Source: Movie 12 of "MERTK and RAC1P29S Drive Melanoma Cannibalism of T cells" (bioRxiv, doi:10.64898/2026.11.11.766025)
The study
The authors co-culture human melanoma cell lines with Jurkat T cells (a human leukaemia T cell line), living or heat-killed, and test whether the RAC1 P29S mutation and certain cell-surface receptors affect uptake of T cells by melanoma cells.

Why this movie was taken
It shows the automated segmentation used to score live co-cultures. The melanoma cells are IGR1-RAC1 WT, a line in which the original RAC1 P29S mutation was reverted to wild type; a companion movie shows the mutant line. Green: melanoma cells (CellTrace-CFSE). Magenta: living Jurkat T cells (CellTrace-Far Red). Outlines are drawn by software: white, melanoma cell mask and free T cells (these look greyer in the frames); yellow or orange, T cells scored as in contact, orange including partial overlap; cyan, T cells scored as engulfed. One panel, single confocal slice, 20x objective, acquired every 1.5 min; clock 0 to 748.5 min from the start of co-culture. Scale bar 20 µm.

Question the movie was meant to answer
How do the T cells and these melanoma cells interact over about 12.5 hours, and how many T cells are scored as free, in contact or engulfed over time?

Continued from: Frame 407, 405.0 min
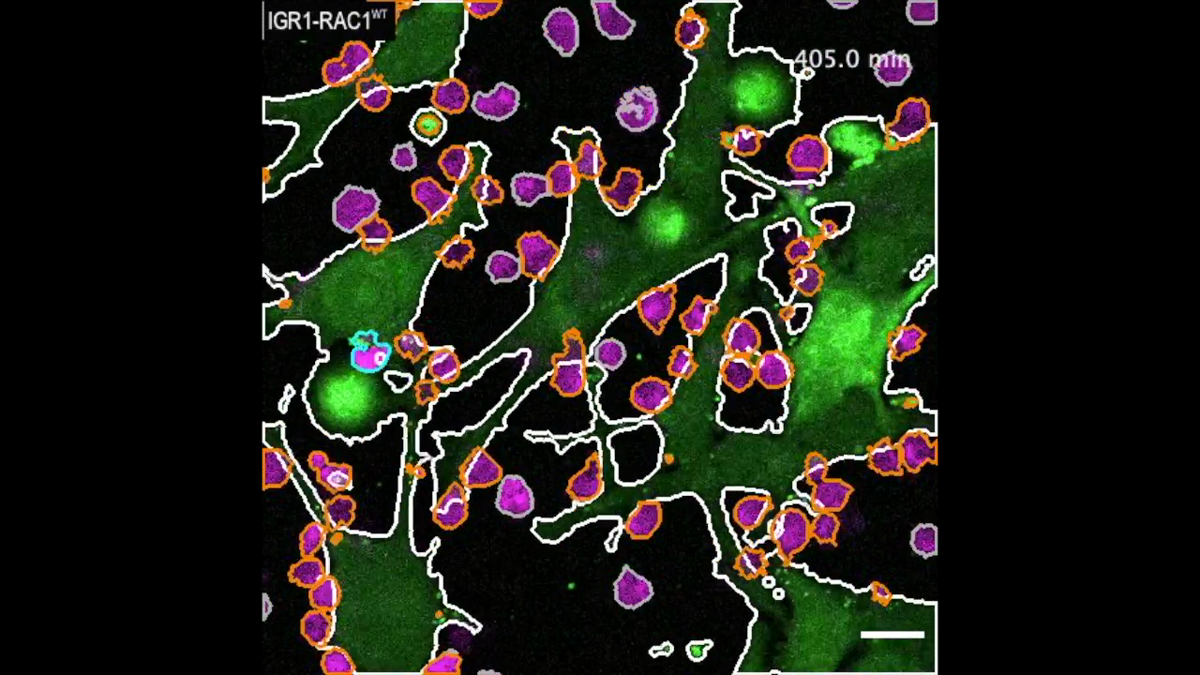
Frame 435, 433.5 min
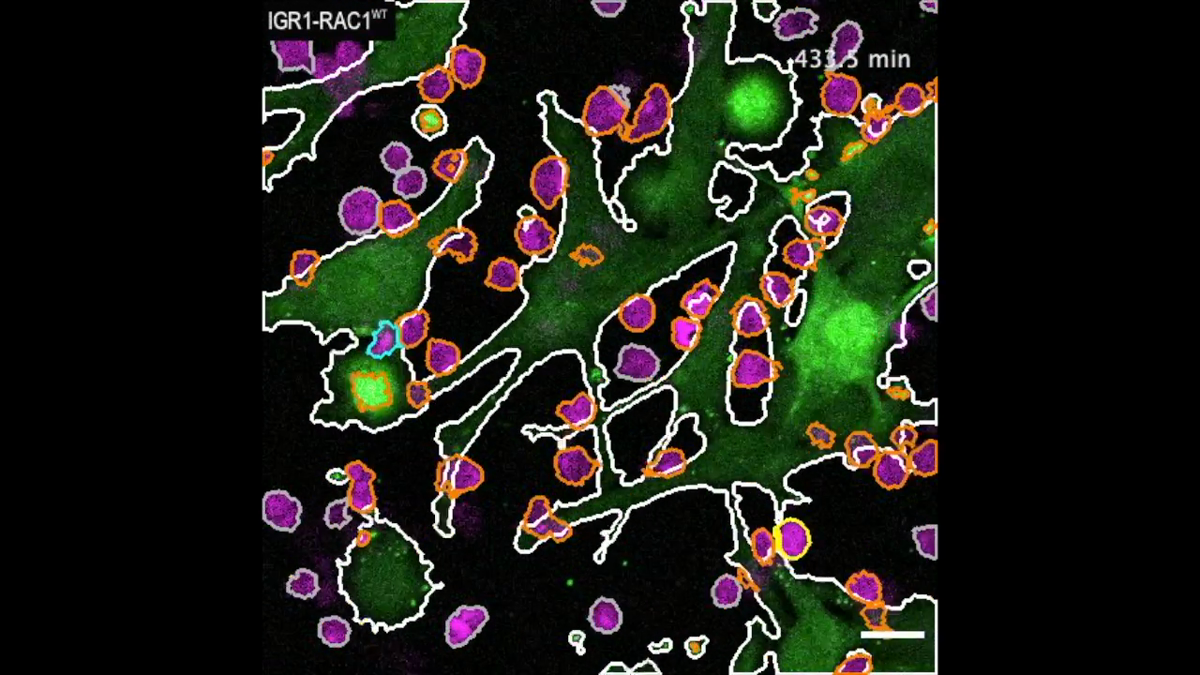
The lower-left melanoma cell rounds up and lets go of its neighbours, shedding the T cells on its flank. Its broad body narrows by 411 to 415.5 min, the thin process reaching up to the left cell's junction persists to 420 min and is broken by 423 min, and a compact, nearly circular, short-spiked body remains by 433.5 min. Entry into mitosis would do this: CDK1–cyclin B1 takes apart focal adhesions, which is needed for rounding (PMC9106588), while cortical myosin pulls the cell into a ball. Partial loss of adhesion in interphase can look superficially similar (PMC10165398), and no chromosome marker is present to decide. The cell keeps its dye, so lysis is not shown. The T cells lining its left margin are gone and most nearby ones are now free, so their hold probably depended on that spread edge.

The persistent candidate beside the left rounded melanoma cell stays scored engulfed, apart from a lapse at 421.5 min, but its signal shrinks and dims. Movement out of the slice, replacement by another T cell or breakdown could all explain this.

The central cell's dim haze regains contact scores in place from 411 min, weakening my suggestion that it simply left the slice. The irregular upper-right melanoma body dwindles to scraps, fitting either disintegration or drift.

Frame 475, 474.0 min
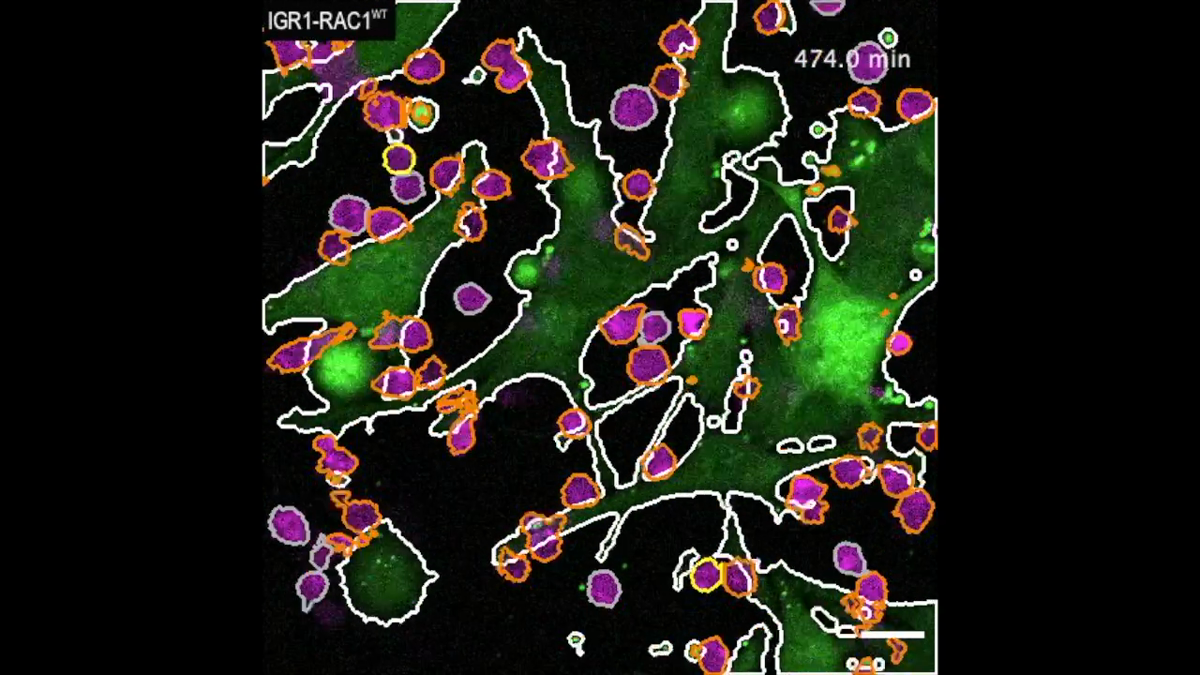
The melanoma cells close and reopen spaces around T cells, which again accounts for the engulfed calls. A bright, rounded melanoma cell, probably the one that had been lying over the central cell, is sharply in focus over the upper cleft between that cell's two arms at 439.5 min. By about 450 min melanoma signal fills the cleft's lower end, and a T cell there is scored engulfed, with brief lapses, until just before 474 min, when the cleft has reopened and only a contact remains. On the right, margins close a slit around another T cell, scored engulfed at 468 min; by 474 min a contact outline remains with almost no T-cell signal in it. Burial, displacement and leaving the slice all remain possible.

The lower-left cell holds a smooth, round, compact shape from 433.5 to 474 min. It neither respreads nor loses its dye, which suits a cell in mitosis better than one simply withdrawing.

The persistent left-hand candidate loses its score by 447 min, regains it at 459 min, then ends as dim contact, weakening the case for a sealed phagosome.

The central cell withdraws its lower-left arm, mostly between 439.5 and 459 min, probably by adhesion loss and contraction; T cells remain at the stump. A small bright body develops at its left margin by 447 min, perhaps a bleb or adherent fragment.

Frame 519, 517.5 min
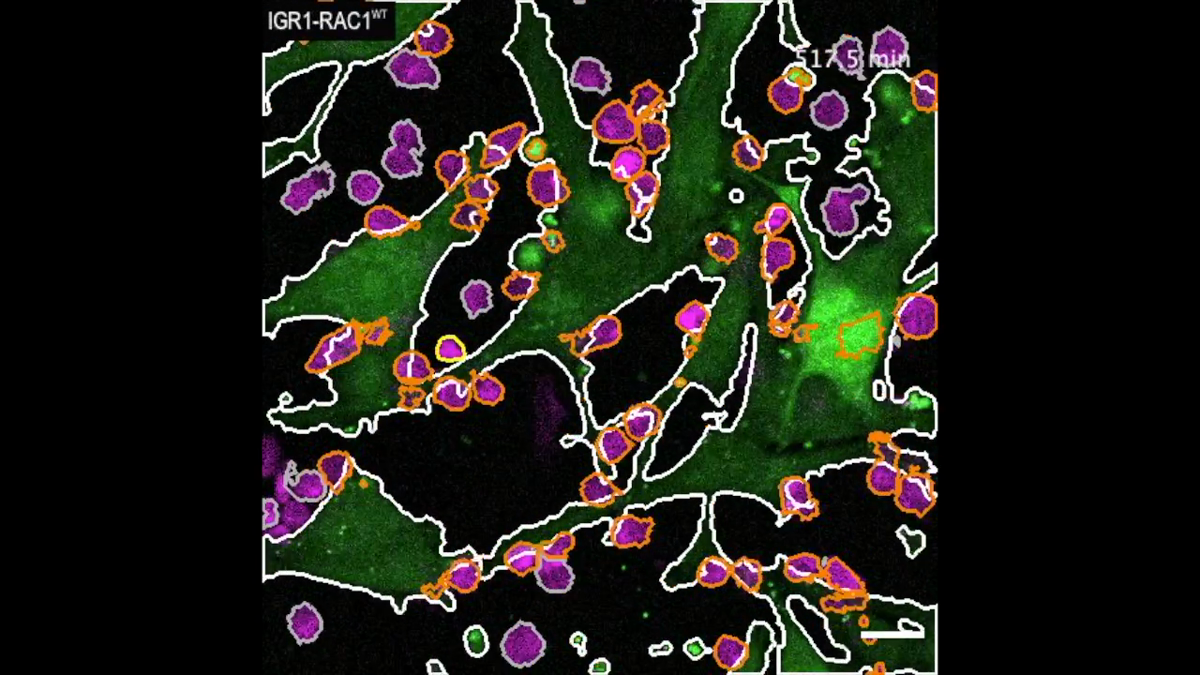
The lower-left melanoma cell divides. After about 45 min as a ball it elongates at about 478 min, and by 480–481.5 min a furrow has cut it into two round bodies of similar size, each with roughly half the mother's estimated volume and about as much dye brightness. A second cell drifting past would not explain one body shrinking as two appear. Mitotic rounding therefore accounts for the earlier shape change, and actomyosin ring contraction at the furrow is the usual engine of such a split, although neither chromosomes nor myosin are marked here. The pair respreads at once, forming a broad polygon by 495 min and reaching the lower cell's tip by 517.5 min, probably by renewed actin protrusion and adhesion; the mask then no longer separates the daughters. T cells again gather along the left side, some scored free or unscored.

Uptake gains no support. The right-hand slit that closed on a T cell at 468 min stays empty of T-cell signal, so that cell was lost from view. In the separate upper-right gap, a T cell held in contact from 480 min is scored free by 517.5 min. A small fragment beside the left rounded melanoma cell is engulfed at 511.5 min but contact by 517.5 min, when the melanoma cell is again out of the slice. Meanwhile, T cells accumulate in the upper cleft, rising to five, probably by adhering to one another and to melanoma margins.

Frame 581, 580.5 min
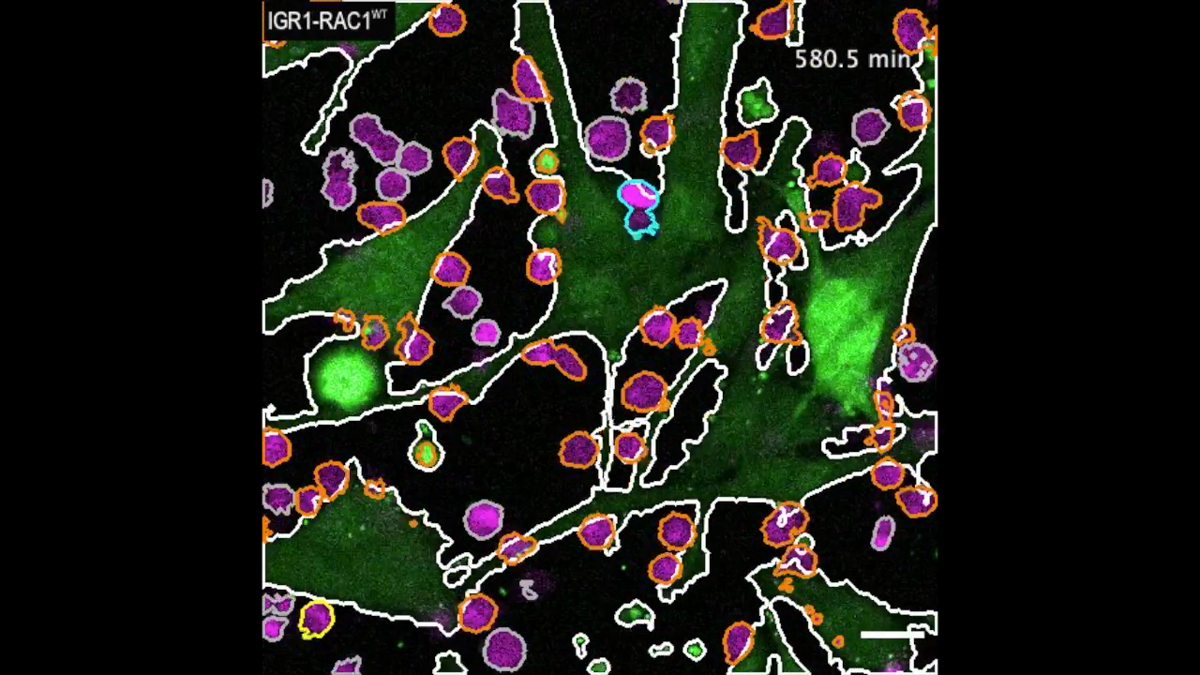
The central melanoma cell closes the bottom of its upper cleft around two T cells, giving a new candidate for uptake. Five T cells crowded there at 517.5 min; the upper ones shift or leave, while a bright one stays at the base and is scored engulfed from about 552 min, with lapses to contact, and again at 580.5 min. By then a dimmer T cell just below it shares the engulfed call. The narrow tip of the cleft is no longer distinct, so margins may have advanced around them, but the bright cell still borders the open cleft. Burial in a closing fold fits as well as phagocytosis. On the right, an engulfed call in the slit at 540 min has become contact by 547.5 min.

The left cell loses ground below the corridor between 540 and 547.5 min, opening space where the rounded melanoma cell reappears. The central cell and its right neighbour also separate along a lengthening slit, probably through weakened adhesion. Contact marks within the left rounded cell at 570 min are false calls.

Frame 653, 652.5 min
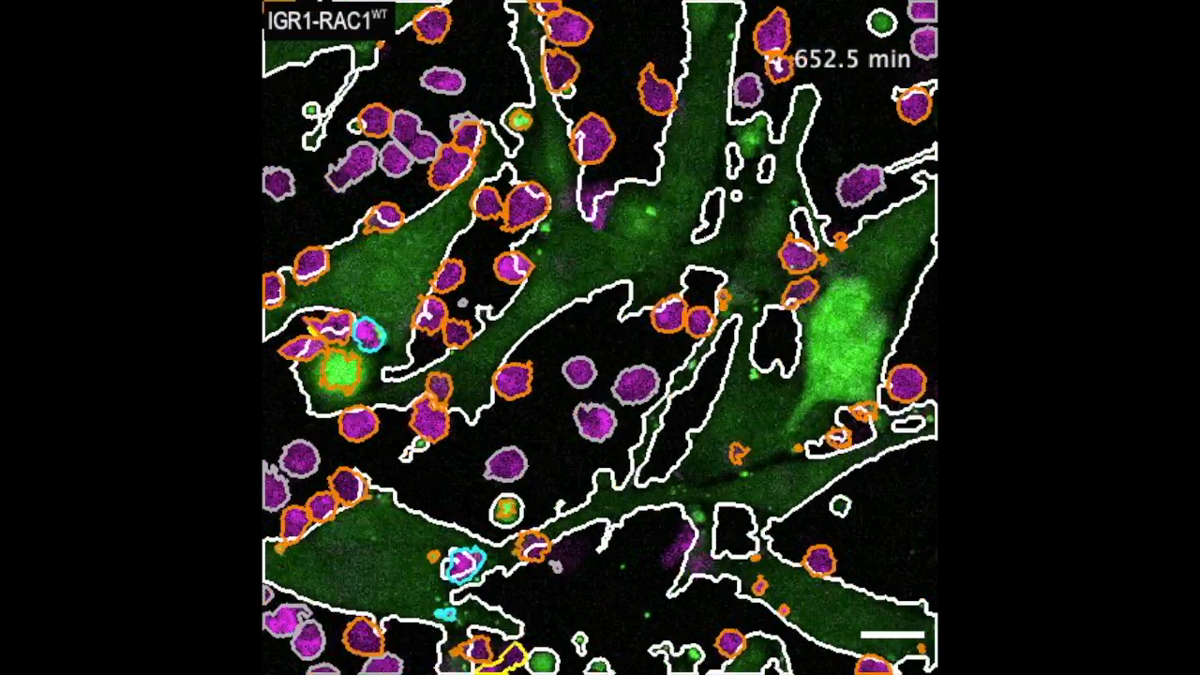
The central melanoma cell does not retain its latest uptake candidate. The bright T cell at the base of its upper cleft switches between engulfed and contact scores and is contact from about 625 to 640.5 min. By 652.5 min only hazy, unoutlined T-cell signal remains beside a reopened notch, so displacement or leaving the slice fits better than a sealed phagosome.

Elsewhere, closing spaces create new candidates. At the junction of the lower-left and lower cells, a T cell scored contact at 628.5 and 640.5 min is scored engulfed at 652.5 min. It sits in a hole in the melanoma mask, so margins of two neighbours could surround it without internalization. Another, wedged between the left cell and the rounded melanoma cell, is scored engulfed at 640.5 and 652.5 min. T-cell signal at that site was very weak between about 590 and 611 min, so this may be a new arrival there.

The central melanoma cell loses its thin downward strand between 592.5 and 604.5 min, probably through adhesion loss and contraction, while its lower-left arm later broadens. Several T cells in the enlarged gap are free. The contact outline inside the rounded melanoma cell is again a false call.

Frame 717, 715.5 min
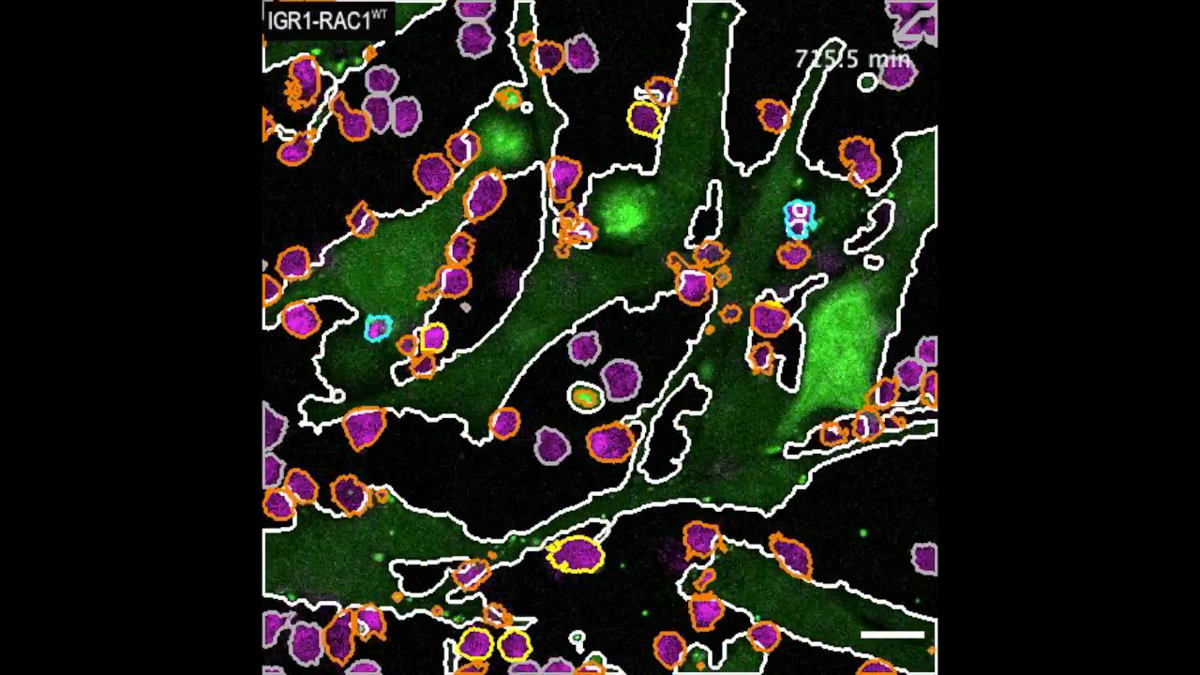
The melanoma cells again gain and lose uptake candidates as their margins move. On the right, melanoma signal fills the notch between two neighbours from about 684 min, and a T cell there is scored engulfed from about 688 to 715.5 min. Advancing lamellae could enclose or cover it, so uptake is possible but unproven. The candidate at the lower-left junction is contact by 664.5 min, fitting a space that merely closed and reopened.

The left candidate loses its outline at 672 min, then is scored engulfed again from 684 min, but is smaller by 715.5 min. It stays inside the mask while the rounded melanoma cell beside it dims, either flattening or leaving the slice; breakdown of the T cell is not established.

Two bright, rounded melanoma bodies strengthen near the central cell by 684 min, probably cells lying above others; the central one shows dark inclusions from about 676.5 min, possibly vacuoles, and contact outlines within the upper one are false calls. The bridge to the lower-right melanoma cell breaks by 703.5 min, probably through adhesion loss and contraction, and T cells line its freed end.

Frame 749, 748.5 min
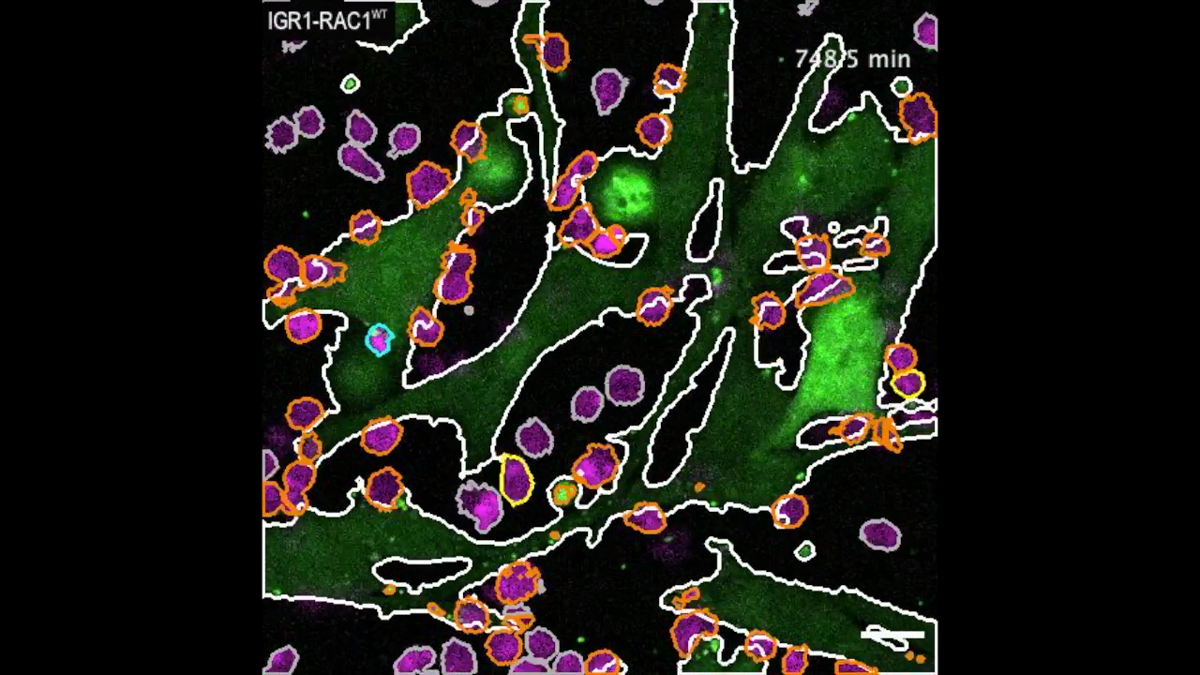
The melanoma cells end the movie still holding most T cells at their surfaces, with just one scored as engulfed. The right-hand candidate fails: by 718.5–720 min holes reopen in the melanoma mask around it, and T cells there are contacts to the end, fitting a fold that closed and parted. A bright T cell pinched beside the central rounded melanoma cell is scored engulfed from 721.5 to 726 min, then contact beside a widening gap, the same brief pattern.

The left candidate remains at its site, unscored only for moments near 724 and 732 min although its signal is still visible. This small, irregular, bright T-cell body may be internalized or a fragment pressed between melanoma cells; one slice cannot decide, and digestion is not shown.

A T cell appears to slide about 25 µm along the lower cell's process toward its junction with the lower-left cell by 727.5 min, then stays there, fitting crawling or drift followed by adhesion; another T cell nearby makes its identity less than certain. The central cell extends its lower-left point roughly 15 µm, probably by actin assembly, and T cells collect beside it.

The central rounded melanoma cell still shows dark inclusions; they lack T-cell dye, so they are not evidence of uptake.

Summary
The melanoma cells form an adherent network whose edges and clefts catch living T cells, hold them loosely and release them. T cells dominate the margins from 0 min and still do at 748.5 min, while some travel, cluster or detach. One moves about 48 µm along a corridor from 171 to 204 min. Melanoma cells meanwhile remodel, probably by actin-driven spreading balanced against adhesion loss and myosin contraction. The lower cell withdraws by 109.5 min and is broad again by 163.5 min. The lower-left cell rounds up by 433.5 min, losing T cells from its flank, divides into two at 480–481.5 min, and the pair has respread by 495 min. These shape changes, with rounded cells drifting over the layer, open and close spaces around T cells and account for most engulfed scores. The notch T cell loses its score by 213 min and is gone by 252 min; the cleft and right-hand candidates fail by 652.5 and 720 min. Only a small T-cell body at the left junction remains scored engulfed at the end, and it is probably not the T cell held there at 337.5 min. Neither lysis by T cells nor digestion of T cells is shown.

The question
The movie answers partly. Interaction is mainly reversible surface contact. By eye, the frames at 0, 163.5, 337.5, 517.5 and 748.5 min carry roughly 13–20 free and 40–50 contact outlines. A count of closed outlines, which misses cells cut by the field edge, averages 40–43 contacts in every 75-minute block, with free cells near 9 for most of the movie and 13–14 in the last two blocks. Engulfed scores are highest early, about two per frame and up to four or five in the first 150 min, then mostly zero to two, with a brief rise to three near 685 min. They do not accumulate, and successive scores often mark different T cells. Contact counts include fragments and false calls within melanoma cells (for example 517.5 min), and some clumped T cells are unscored. Stable uptake is not demonstrated, but the single slice cannot exclude it for the left candidate. In the companion mutant movie the same count rises, from about one to six or more engulfed per frame. That contrast fits a P29S effect, but these are single fields and cannot establish it.

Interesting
1. The lower-left melanoma cell rounds, divides and respreads between 405 and 517.5 min, and T cells leave its flank as it rounds and gather there again afterwards. The division is clear from shape; that rounding caused the release is a guess, since T cells also leave spread cells. Loss of focal adhesions at mitotic entry is known from other cells (PMC9106588). A histone reporter with an adhesion marker, comparing T-cell detachment from mitotic and interphase cells, would test it, and would show whether the lower cell's retraction and two-lobed return (84–150 min) was also a division.

2. Small round bodies carrying mainly melanoma dye sit at melanoma margins, some outlined as T-cell contacts (163.5, 337.5, 517.5 and 748.5 min). They may be blebs, shed vesicles or apoptotic bodies, or T cells that acquired melanoma material. I am fairly sure of the dye, unsure of the identity. Annexin V, a caspase reporter, a T-cell membrane marker and z-stacks would help.

3. T cells gather in clefts, reaching five in the upper cleft at 517.5 min, and also form clumps away from melanoma. Confinement or T cell–T cell adhesion could explain this; I am moderately sure of the clustering. In mouse tumours activated T cells aggregate through LFA-1 and ICAM-1 (PMC6143661). Blocking that pair and comparing with passive beads in similar clefts would test it here.

